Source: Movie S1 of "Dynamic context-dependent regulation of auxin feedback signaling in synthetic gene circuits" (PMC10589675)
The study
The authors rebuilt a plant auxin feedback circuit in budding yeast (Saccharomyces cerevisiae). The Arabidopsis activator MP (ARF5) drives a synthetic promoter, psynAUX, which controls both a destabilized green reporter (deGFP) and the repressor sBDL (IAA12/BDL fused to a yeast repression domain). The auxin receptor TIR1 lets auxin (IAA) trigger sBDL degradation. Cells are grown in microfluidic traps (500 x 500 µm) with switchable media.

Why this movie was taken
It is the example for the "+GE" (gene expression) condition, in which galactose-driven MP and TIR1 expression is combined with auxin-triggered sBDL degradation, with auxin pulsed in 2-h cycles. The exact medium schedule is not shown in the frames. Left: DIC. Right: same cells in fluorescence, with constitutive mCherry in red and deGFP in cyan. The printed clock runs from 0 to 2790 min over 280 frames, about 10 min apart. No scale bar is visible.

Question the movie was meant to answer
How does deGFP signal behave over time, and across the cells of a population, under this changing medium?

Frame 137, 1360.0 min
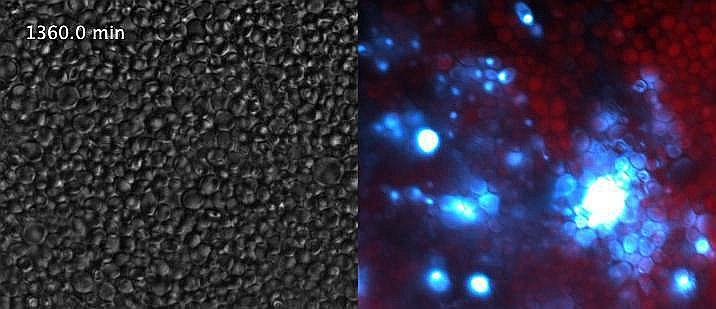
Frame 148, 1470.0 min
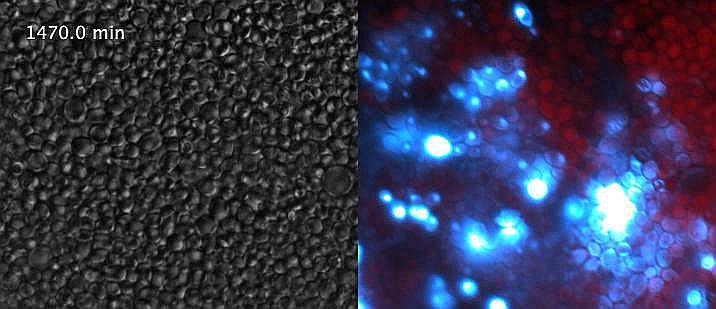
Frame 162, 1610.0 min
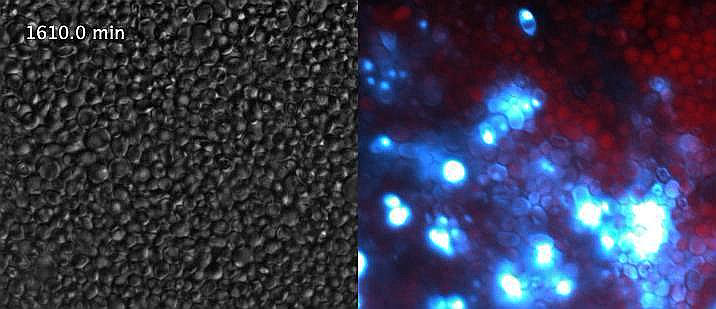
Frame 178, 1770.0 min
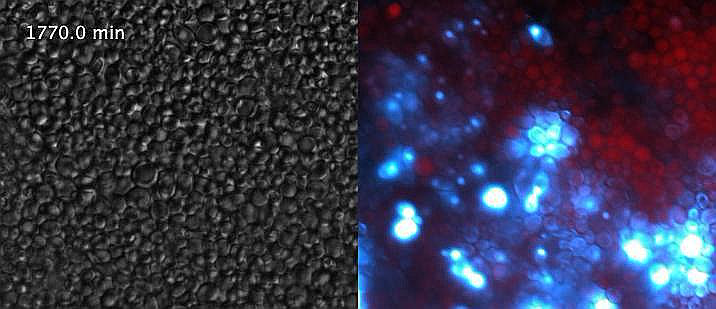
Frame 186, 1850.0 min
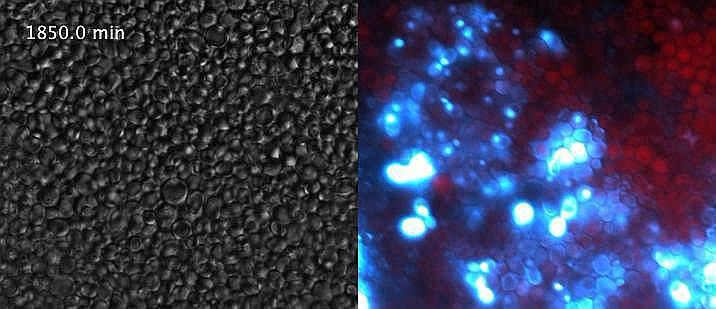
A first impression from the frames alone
Slow shared deGFP waves of about 6-8 h under a nominal 2-h auxin cycle. Separated groups rise and fall together, with crests near 1520, 1910, 2400 and weakly 2760 min, and no 2-h rhythm stands out. Most of each change remains when cells are followed with the drift. The medium schedule is not visible, so a slow medium step, delayed sBDL feedback, slow MP/TIR1 supply, aliased pulses or a metabolic/growth state shared by the layer all remain open. The uneven spacing argues against a simple clocked input, but three intervals are few.

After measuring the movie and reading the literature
Slow shared waves already reported by the authors
Yeast carrying a plant hormone circuit brighten and dim together about every 6 to 8 hours while the hormone is said to be pulsed every 2 hours; the authors already report and plot this slow rhythm, and its cause remains untested here.

The cause of these waves cannot be tested from the movies: there is no valve log, constant-medium run or independent reporter. What can be tested is whether they exist and are shared.

They do. Field deGFP crests at 1530, 1910, 2400 and weakly about 2750 min. Following patches with the drift, 8 of 8 zones fall, rise and fall again around the 2400 wave, and 7 of 8 rise into and 8 of 8 fall after the 1910 wave. The turn at 1530 is found in only 5 of 8 and at 2760 in 4 of 8, near chance. Mean pair correlation is 0.65, 0.62 for non-adjacent zones, against a null 95% of 0.12. In fixed zones sharing is weaker, 0.24 against 0.06, and a stricter leave-one-out test passes in 1 of 16, so the claim rests on drift-followed patches and two strong waves. Focus does not carry the waves and drift-followed red in dim pixels barely does, though bleed-through and a weakly following dark corner make mCherry imperfect. A 2-h component is absent, where an added 1% ripple was recovered and S5 gave a clear one.

One of four other movies, S3, with the same gene-expression control and another activator, shows the waves more strongly (13 of 16 zones). S2 and S4 show irregular slow change, less shared but above the null; S5 has a 135-min ripple.

The paper says all this. It gives 6-h periods for 2-h auxin cycles, cites this movie, plots 16 traps in Fig. 1G-H, and suggests repressor degradation delay and negative feedback. S1 crests fit Fig. 1G with a 10-h shift. The finding is therefore in the source paper.

What is left is small. The reader's remark on uneven spacing has support outside this movie: S3 intervals run from 300 to 500 min, and mean intervals in Figs. 1G, 1K and 2E lengthen, with troughs at similar hours. S1 itself does not lengthen significantly, nor do its zones (1 of 3). Drawn medium bars differ in cycle length on their own axes, so they do not settle the input.

I favour delayed feedback with galactose-gated supply (about 50%), over a layer-wide state (23%) or a schedule unlike the drawing (22%). The valve log and one trap in constant auxin and galactose would decide. Searches found no closer case.

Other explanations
1. Actual medium schedule slower or different from the drawn bars. FOR: the Fig. 2E bar measures about 2.4 h per cycle and 1K about 1.8 h on their own axes, against 2.0 h in 1G and 2G; S5 ripples at 2.25 h; troughs in three experiments agree within about 0.6 h (1G 5.8, 11.7, 18.5, 26.3; 1K 11.8, 18.7, 26.4; 2E 5.8, 12.3, 18.9, 26.4) (read by eye); the group has used a gradually changing period before, though speeding up. AGAINST: text states 2-h cycles and all bars are regular. Cannot be tested without the log. About 22%.
2. Layer-wide metabolic, growth or supply state. FOR: similar hours across circuits, some residual red change, slow shared change in -GE movies. AGAINST: drift-followed red in dim pixels hardly moves; S5 differs. About 23%.
3. Aliasing of 2-h pulses by sampling: 10-min frames give 12 samples per cycle. Below 1%.
4. Drift, focus, lamp, bleaching, glare: checks speak against. About 4%.

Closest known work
PMC10589675 (source, opened): same movie, same slow shared waves, same suggested cause; nothing in the first reader's finding is left as new. It calls them 6-h and once per three pulses, while its own plotted mean intervals, read by eye, are 6.4, 6.7, 7.8 h; only that reading is left over. PMC8242030 (Pérez-García 2021, passages opened): same lab and platform, isolated yeast colonies synchronised by switching media with periods from 10 to 2 h; there cells follow the input and receptors are bacterial. PMC5792956 and PMC4373724 (abstracts only): models of Aux/IAA feedback, no pulsed yeast.

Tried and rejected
Whole multiples of 120 min in S1: undecided. Lengthening in S1: not supported. Crest at 1530 as a trap-wide crest: 5 of 8 followed and 6 of 16 fixed zones, not clearly above chance. Leave-one-out null in S1 fixed zones: 1 of 16 passes. S2 against Fig. 1K: two troughs agree, later ones do not. Whole-field mCherry as control: follows green (r 0.70), so dim pixels were used. S3 and Fig. 2E align on a 1.09 time scale: one trap, too little for a clock claim. Dataset S1: not available.

